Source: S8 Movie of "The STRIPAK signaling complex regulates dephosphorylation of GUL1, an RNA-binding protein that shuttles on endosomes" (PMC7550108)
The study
The authors compare protein phosphorylation in wild type and STRIPAK mutants of Sordaria macrospora, then study one candidate target, GUL1, using deletion and phosphorylation-site mutants and live imaging of tagged protein.

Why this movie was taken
It is one of several two-colour recordings of GUL1 with another tagged protein. A living hypha carries GUL1-DsRed (red) and GFP-Rab7 (green), a marker for late endosomes; in the single merged panel, overlap looks yellow to orange. For co-localization, two strains were grown together on medium-coated slides for 1 to 2 days so that hyphae fused and shared nuclei; both colours were detected simultaneously (dual view). No drug treatment is mentioned. Exposure 150 ms; the printed clock is in seconds, 0 to 14.928. The caption gives 70 frames but the file has about 150, so the frame interval is unsure (about 0.1 s by the clock). Scale bar 10 µm.

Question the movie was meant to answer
How do the GUL1-DsRed and GFP-Rab7 signals behave over time in the hypha, and how do they relate to each other in position and movement?

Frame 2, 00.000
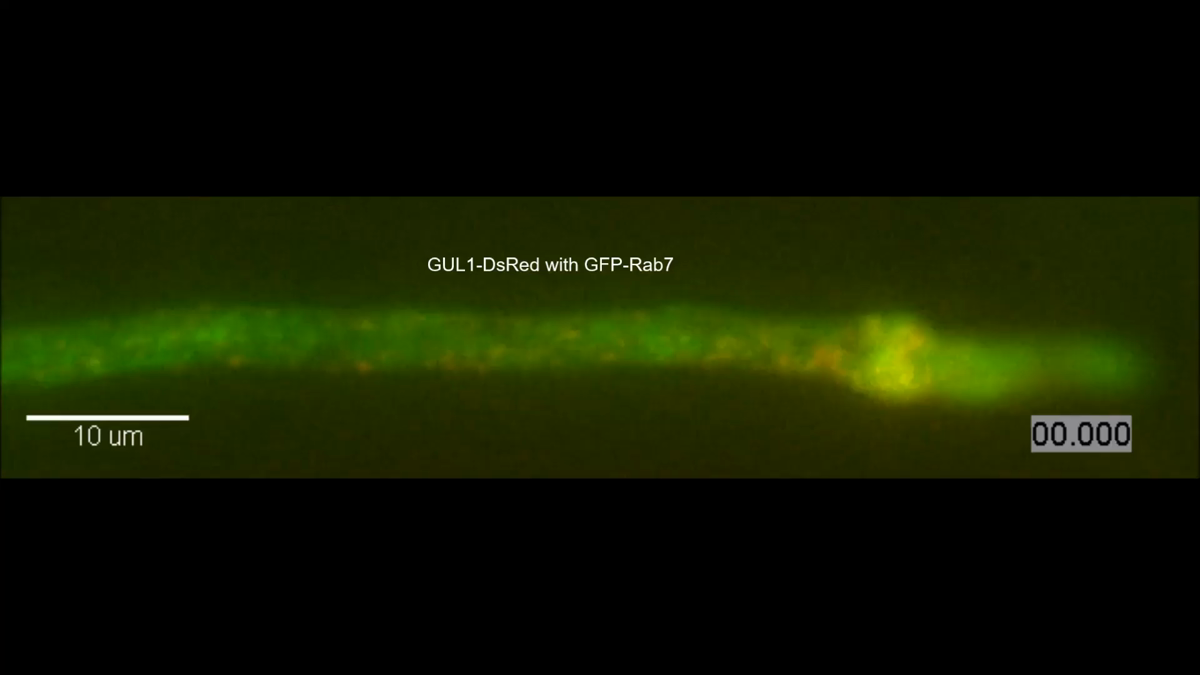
The system is a living Sordaria hypha, a tubular cell that depends on long-distance transport. GUL1 is an RNA-binding protein; in related fungi such proteins can ride endosomes that motors carry along microtubules, taking mRNAs with them. Rab7 is a small GTPase that marks late endosomes, which mature toward fusion with the vacuole. The cell carries both tagged proteins because two strains fused and shared nuclei. The recording asks whether GUL1 particles sit on Rab7 compartments and, more tellingly, whether the two move together.

At the start, GUL1 is concentrated in many small particles scattered along the roughly 4 µm wide hypha, several of them near the cell edge. Rab7 is spread more evenly through the cytoplasm, with mottled brighter areas but few sharply resolved endosomes, so some of it may be cytosolic. Some GUL1 particles overlap Rab7 signal while others look mostly GUL1 alone, so any association appears partial. Both proteins are strongest in a swollen region about 5 µm across, perhaps a fusion site, a branch base or a cluster of vacuolar compartments. Overlap there is weak evidence for binding, because a thicker, blurred region stacks separate structures. One frame cannot show movement, so shared transport remains untested.

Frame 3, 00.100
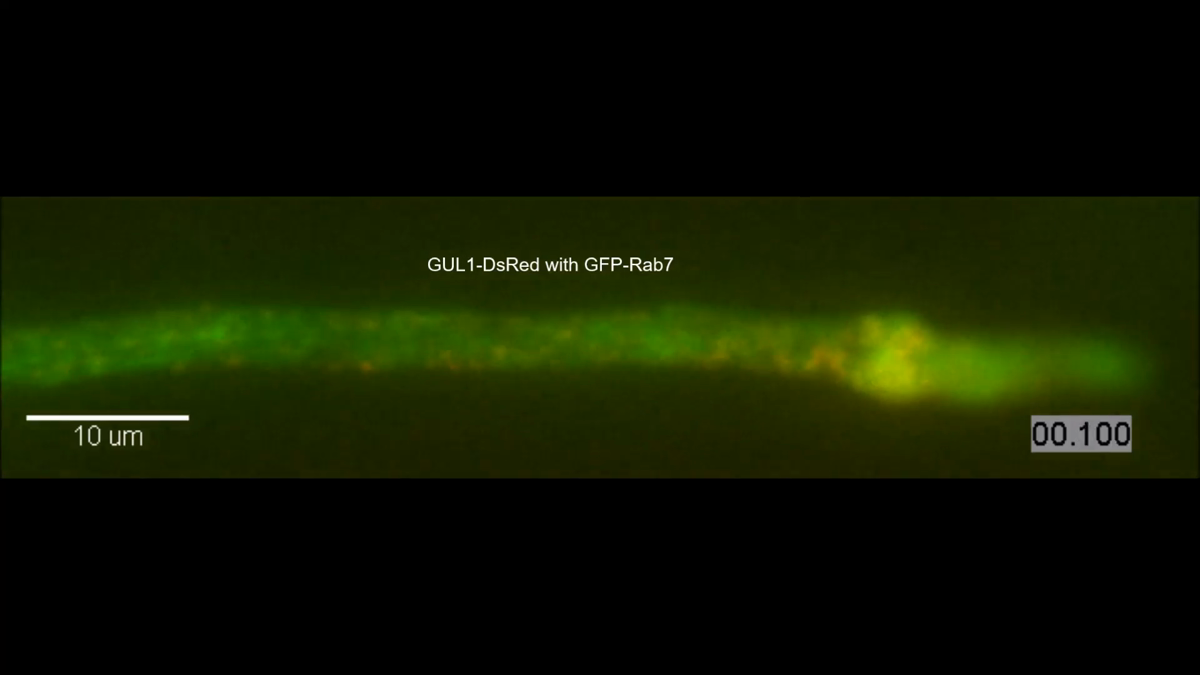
The hypha shows no clear transport over this tenth of a second. The GUL1 cluster beside the swollen region and a particle at the cell edge near mid-hypha stay essentially in place, so at least some GUL1 is held or moving slowly. Fainter GUL1 particles differ between the frames, but they cannot be matched one to one, and noise or drift in and out of focus could explain this as well as movement. Rab7 keeps its diffuse, mottled distribution, and both proteins remain strongest in the swelling.

This does not argue against motor-driven transport. In other filamentous fungi, endosomes run along microtubules at roughly 2 to 3 µm per second, so a carried particle would advance only 0.2 to 0.3 µm here, close to the resolution limit. The stated 150 ms exposure is also longer than this clock step, so speeds will need caution. Shared movement of GUL1 and Rab7 remains untested.

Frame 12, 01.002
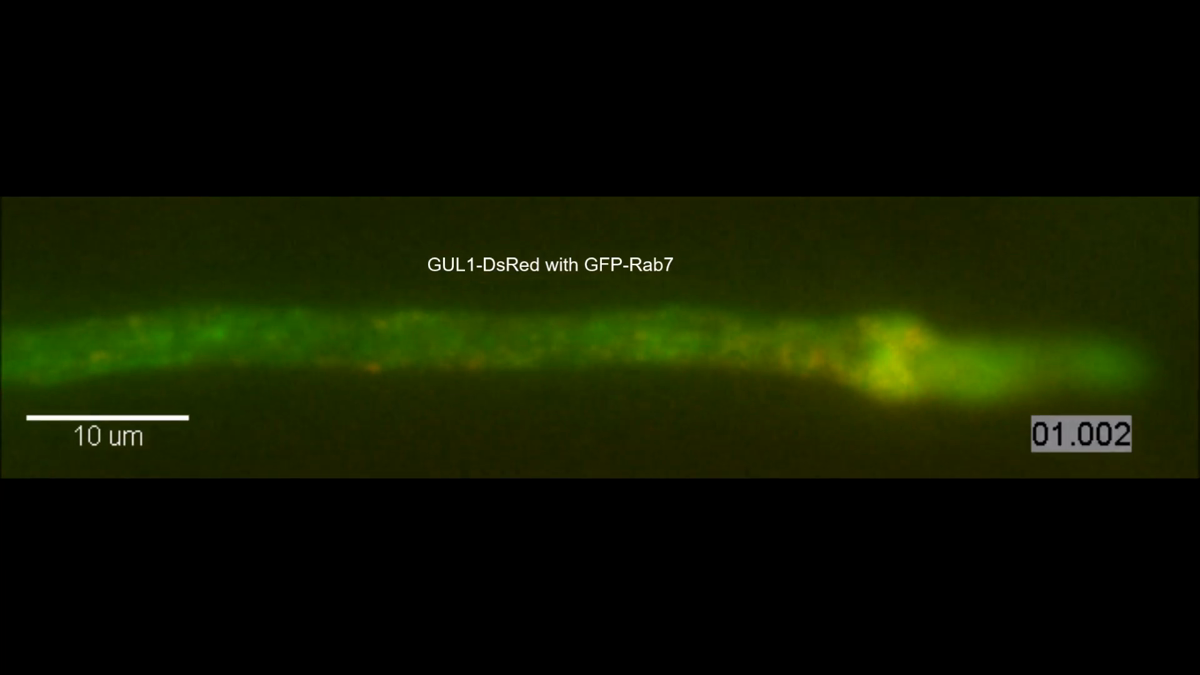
The hypha is moving GUL1 along its length in both directions, while other GUL1 particles stay put. Over this 0.9 s one particle on the cortex opposite the mid-hypha edge particle runs about 3 µm toward the swelling, another inside the hypha runs about 2.4 µm the same way, and a third runs about 3 µm away from it. That is roughly 3 µm per second by the clock, within the range known for endosomes in other fungi and too straight for diffusion, so motors on microtubules are the likely drive. In Neurospora, GUL-1 trafficking depends on microtubules (PMC10512220). Speeds carry some doubt because the stated exposure is longer than the clock step.

The mid-hypha edge particle persists and shifts by only about half a micrometre, so it is probably paused, tethered or confined near the cortex. The GUL1 cluster beside the swelling becomes less compact and weaker, and running particles may be leaving or entering that crowded zone.

Rab7 remains broad and mottled, with a few compact spots that do not move. A faint copy of each GUL1 run appears in the Rab7 channel as a nearly fixed fraction of GUL1 brightness, so it may be leaked DsRed signal rather than an endosome travelling with it.

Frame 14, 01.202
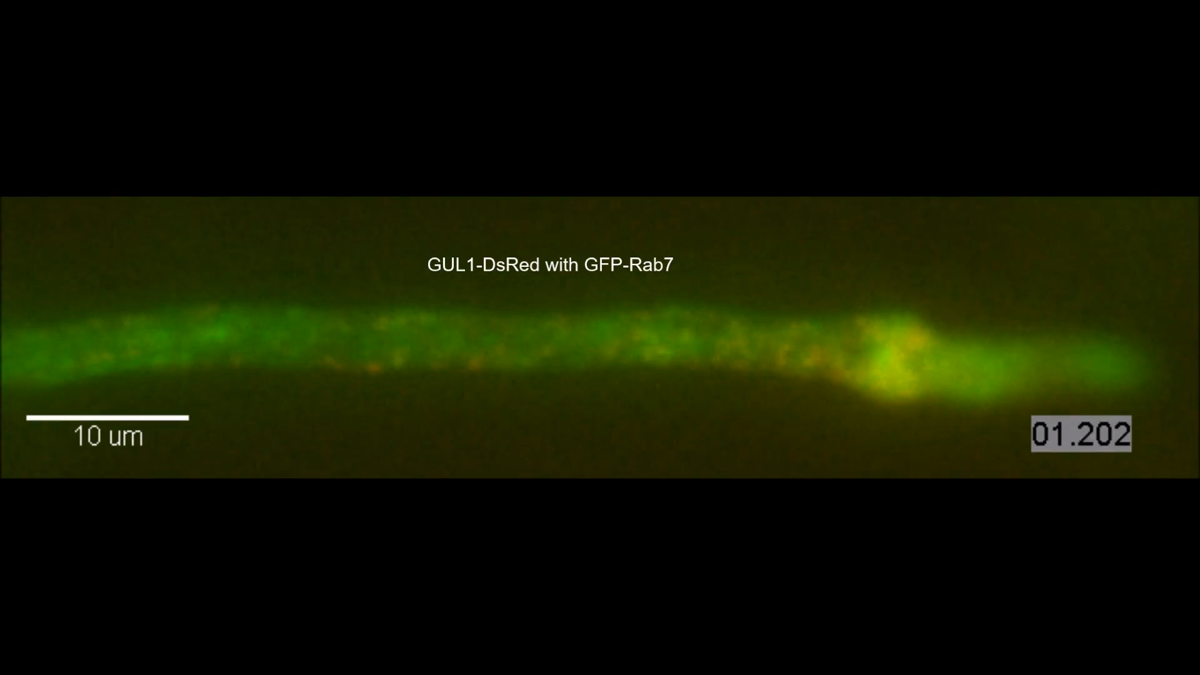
Over these 0.2 s the hypha keeps some GUL1 particles in place while others continue their runs. The particles already under way advance about half a micrometre more, one away from the swelling and one toward it, and another near the opposite cortex in the far part of the hypha also moves away from the swelling. Their headings stay the same as before, which fits motor-driven steps along tracks better than diffusion or particles crossing the focal plane. The mid-hypha edge particle stays in place, strengthening the view that it is tethered or paused near the cortex.

Next to the swelling the particles are too crowded for each to keep a clear identity, so runs and local rearrangement cannot be separated there.

Rab7 keeps its broad, mottled distribution, including a bright patch in the hypha far from the swelling that stays put, perhaps a slow vacuolar or late-endosomal compartment. Some GUL1 overlaps Rab7, but the compact Rab7 spots do not travel with the running GUL1.

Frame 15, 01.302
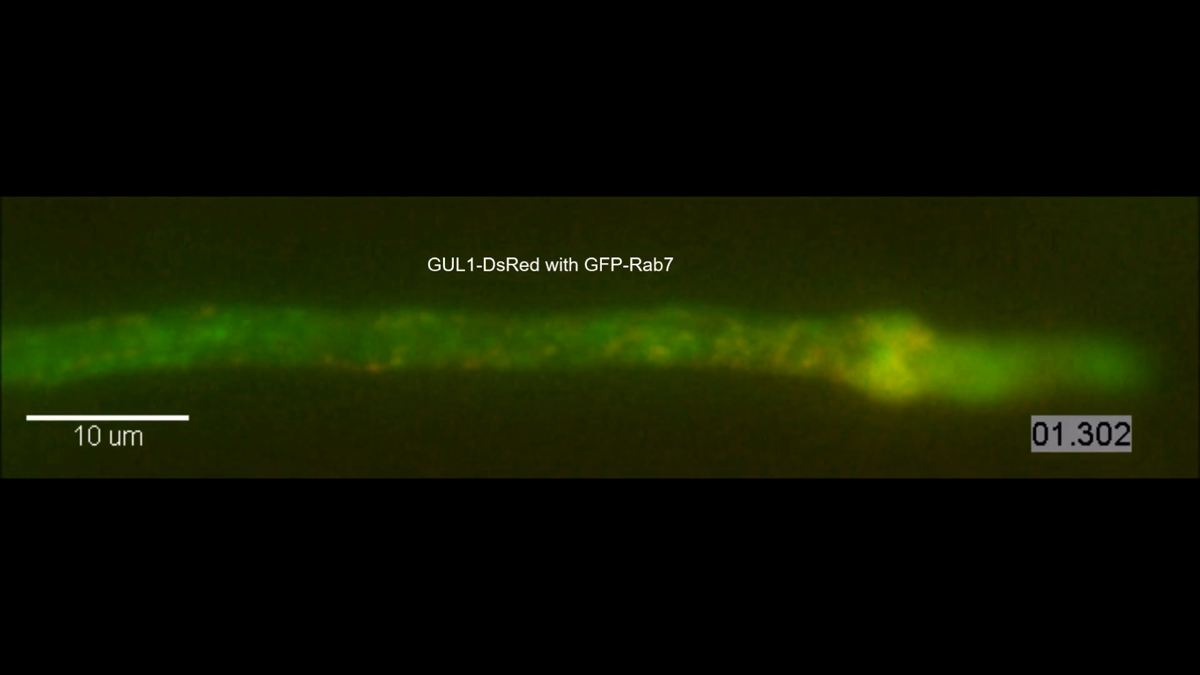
The hypha shows little change over this tenth of a second, and the swelling keeps its internal arrangement. A GUL1-rich patch stays at its shoulder, on the side away from the long hyphal stretch, while a small Rab7-rich spot stays near its centre, roughly 2 µm away. The two proteins are therefore not uniformly mixed even where their overlap is strongest. This refines the earlier picture: GUL1 and Rab7 probably occupy partly separate structures there, such as RNA–protein particles crowded around late-endosomal or vacuolar membranes, with out-of-focus light blending them.

The mid-hypha edge particle of GUL1 also keeps its position, again consistent with tethering or pausing. It looks slightly more drawn out along the cortex because a second GUL1 particle now lies close beside it, on the side facing the swelling. The GUL1 particles already running advance by only 0.1 to 0.3 µm, near the resolution limit, so one such step says little by itself.

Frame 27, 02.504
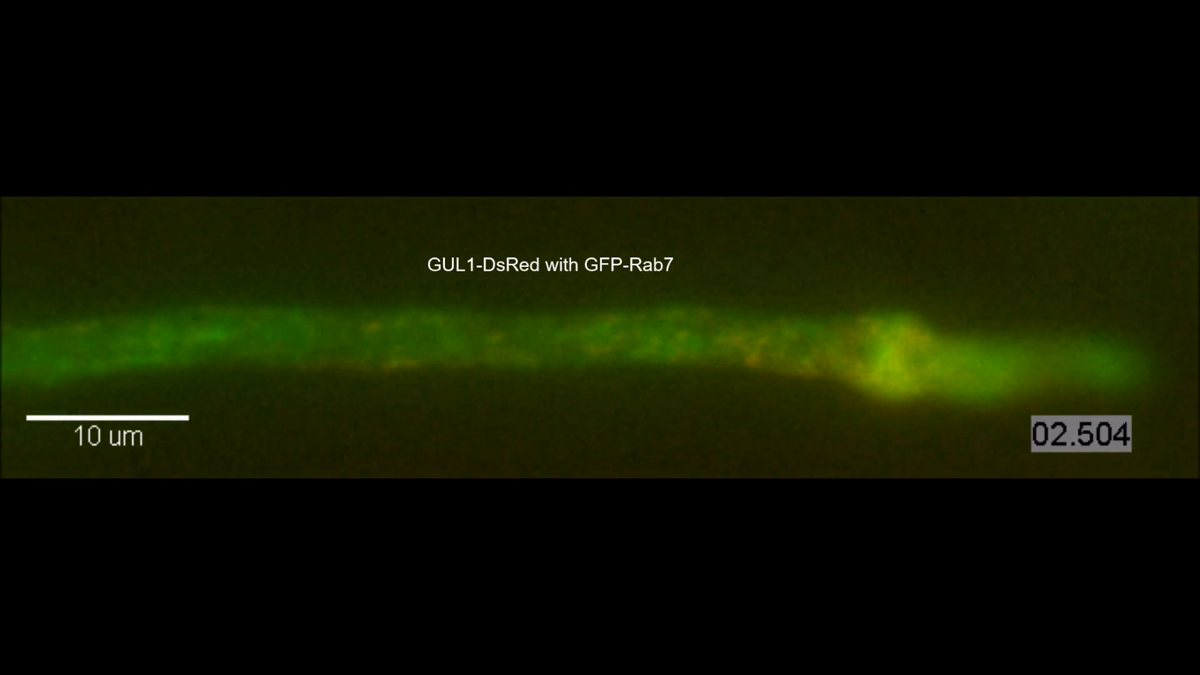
Over this 1.2 s the hypha carries several GUL1 particles past one another in opposite directions. One moves about 4 µm away from the swelling and another about 3.5 µm toward it, and they meet near the same point at about 2.4 s, where they either pass or reverse. In the far part of the hypha one particle runs about 3 µm toward the swelling while another runs about 3 µm away. Speeds of 2 to 3 µm per second and traffic both ways fit opposing motors, such as kinesin-3 and dynein on endosomes in other fungi (PMC4148197), although no motor or track is marked here.

The mid-hypha edge particle holds its site until about 2.0 s and then fades, while other particles line up on the same cortex nearer the swelling by 2.4 s. "Tethered" is therefore too strong, and a pause fits better.

The GUL1-rich patch at the shoulder of the swelling dims but stays in place, partly because all GUL1 signal is declining, as expected of DsRed bleaching.

Rab7 stays broad and mottled, and its bright patch far from the swelling persists without joining any of these runs.

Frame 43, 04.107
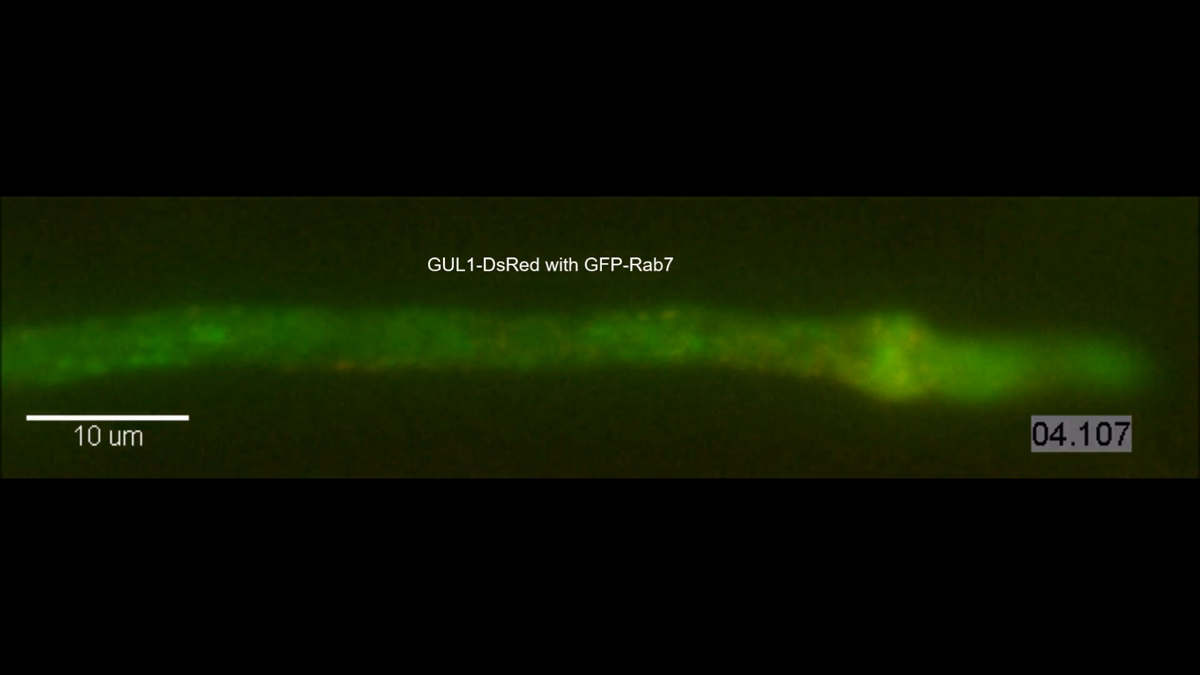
The hypha sends GUL1 along its mid-hypha cortex as a row of particles, and the brightest of them is travelling. The row spans about 5 µm at 3.0 s, and its leading particle moves steadily away from the swelling, about 3 µm in 1.6 s, or roughly 2 µm per second. A shared line with one particle advancing along it points to a cortical track, probably a microtubule, rather than a fixed anchoring site. Deeper in the hypha another GUL1 particle runs about 5 µm away from the swelling, while others run 4 to 5 µm toward it.

By 4.1 s GUL1 is fainter throughout the hypha, including the crowded zone beside the swelling. The net loss above background is gradual and widespread, so DsRed bleaching is likelier than coordinated particle disassembly.

Rab7 stays mottled, and its bright patch far from the swelling persists. The cortical GUL1 row has only a faint counterpart in the Rab7 channel, in proportion to GUL1, and no bright Rab7 compartment moves with it. A weak true Rab7 signal on these particles could still be hidden.

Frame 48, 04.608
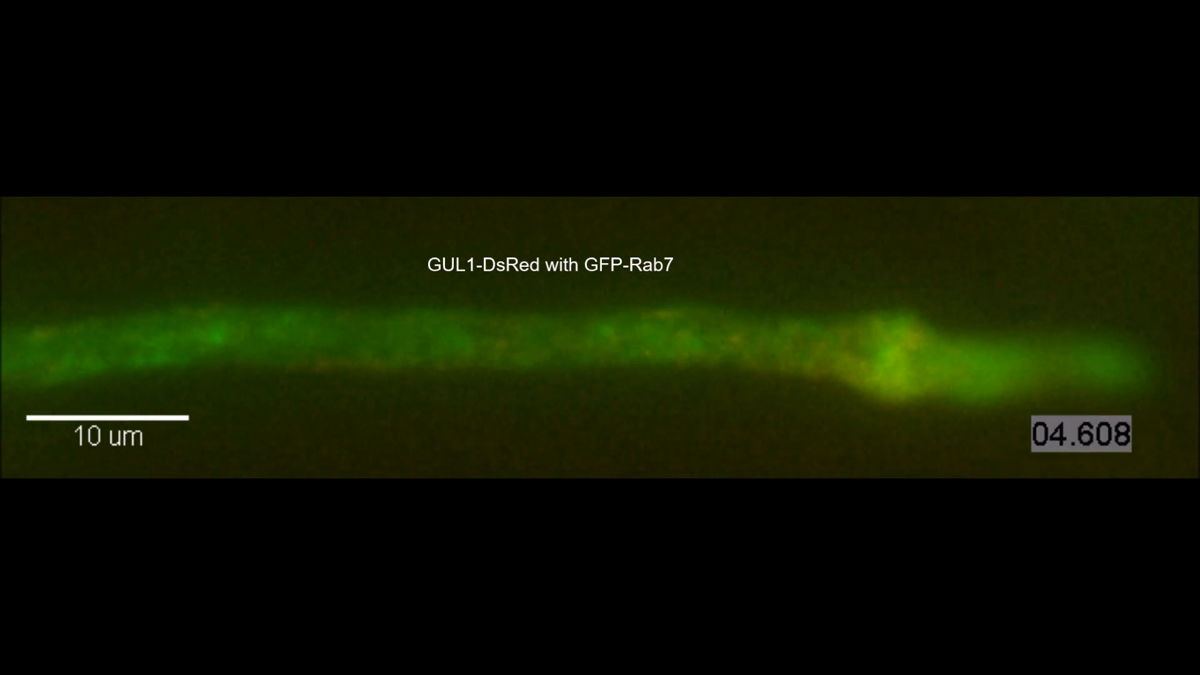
The hypha keeps moving GUL1 along the mid-hypha cortex over this half second. The bright cortical particle advances a further 1.2 µm away from the swelling, at the same 2 to 2.5 µm per second and on the same line, while fainter particles follow behind it in the row. Steady progress along one line fits a cortical track better than exchange at a fixed anchoring site. Elsewhere, one GUL1 particle continues toward the swelling by nearly 2 µm.

The background in the GUL1 channel flickers from frame to frame, but once that is set aside GUL1 stays near its 4.1 s level beside the swelling after its gradual decline. Bleaching therefore remains the best account of the long fade, with camera flicker on top, and neither says anything about particle assembly.

Rab7's bright patch far from the swelling again stays put, as expected for a large, slow compartment. GUL1 spots lie at the edge of another Rab7-rich region at mid-hypha, but this is proximity without joint movement.

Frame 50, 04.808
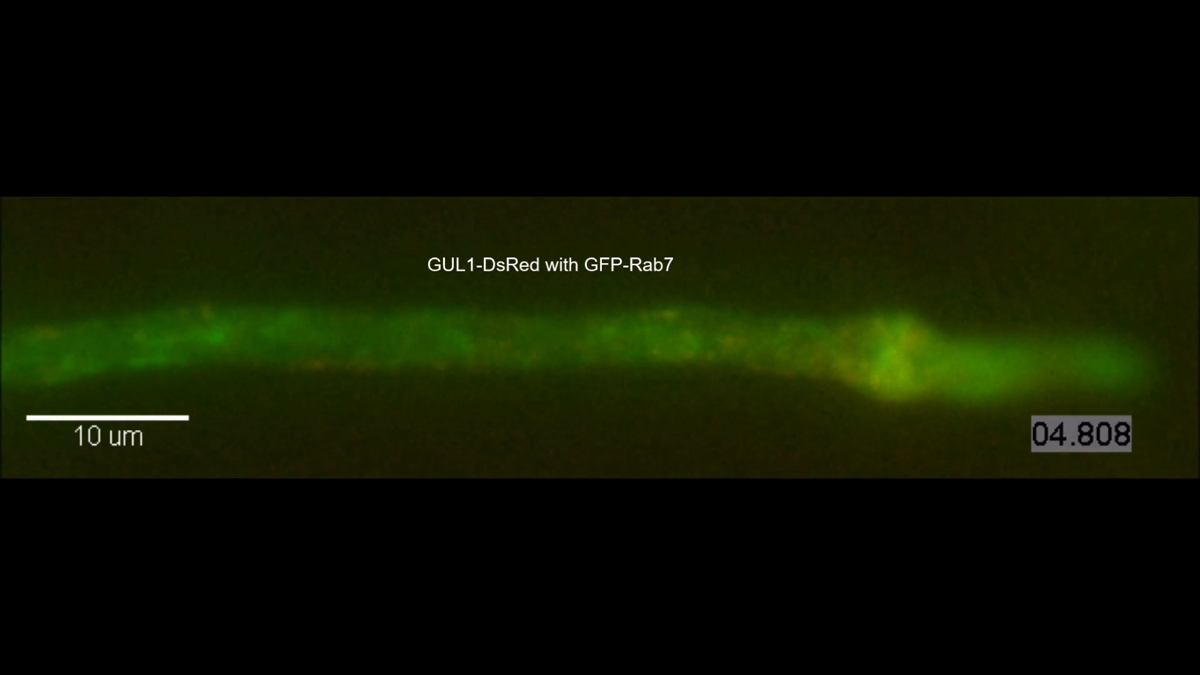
The hypha shows only short steps over these 0.2 s, but they continue its earlier traffic. The bright cortical GUL1 particle at mid-hypha advances about 0.4 to 0.5 µm away from the swelling, and another particle deeper in the hypha moves a similar or larger distance the same way. On the opposite cortex, a short GUL1 streak bordering the mid-hypha Rab7-rich region stays in nearly the same place. The cell therefore has GUL1 both running and paused near its cortex at the same moment.

That streak stays beside the Rab7-rich region rather than filling it, which fits GUL1 particles next to, or only partly attached to, a larger late-endosomal or vacuolar compartment. Far from the swelling, another GUL1 spot becomes clearer at the cortex near the persistent Rab7 patch, but its origin cannot be traced; arrival or a focus change would look alike. No bright Rab7 compartment moves with the running GUL1.

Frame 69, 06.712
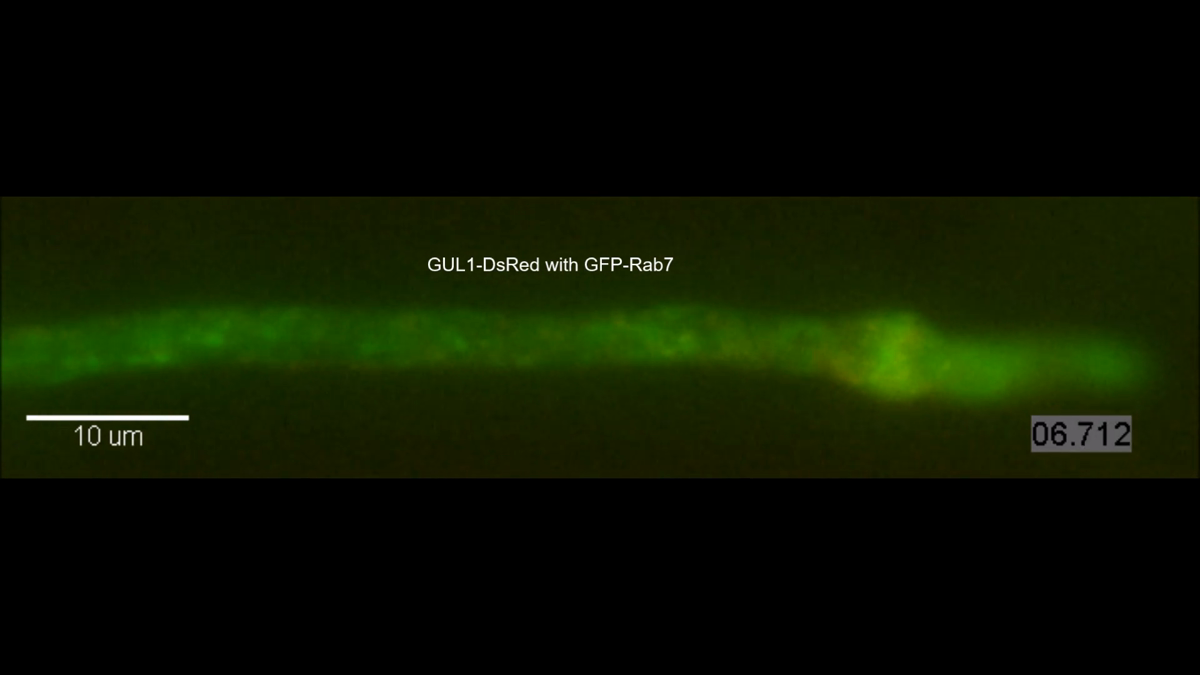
The hypha empties the mid-hypha cortex because its bright GUL1 particle travels off along it. The particle runs from its 4.8 s position another 1.5 µm or so away from the swelling, is plain until about 5.6 s, and then fades. GUL1 on the opposite cortex also fades, with continuing bleaching adding to both losses. GUL1 traffic goes on elsewhere: in the far hypha two particles advance 4 to 5 µm toward the swelling, and near the mid-hypha Rab7-rich region a bright one starts away from it at about 6.0 s.

Rab7 now shows its own, slower transport. One Rab7 compartment advances about 3 µm toward the swelling, at about 1.4 µm per second, and another about 2 µm, reaching the mid-hypha Rab7-rich region near 6 s. Neither carries clear GUL1, so these are probably late endosomes or vacuolar elements moved separately from GUL1. Most Rab7 spots, including the one far from the swelling, stay in place and sharpen slightly.

The faint Rab7-channel copy that accompanies GUL1 runs has dimmed in step with GUL1, while Rab7 compartments have not. It is therefore best read as leaked DsRed signal, not as shared cargo.

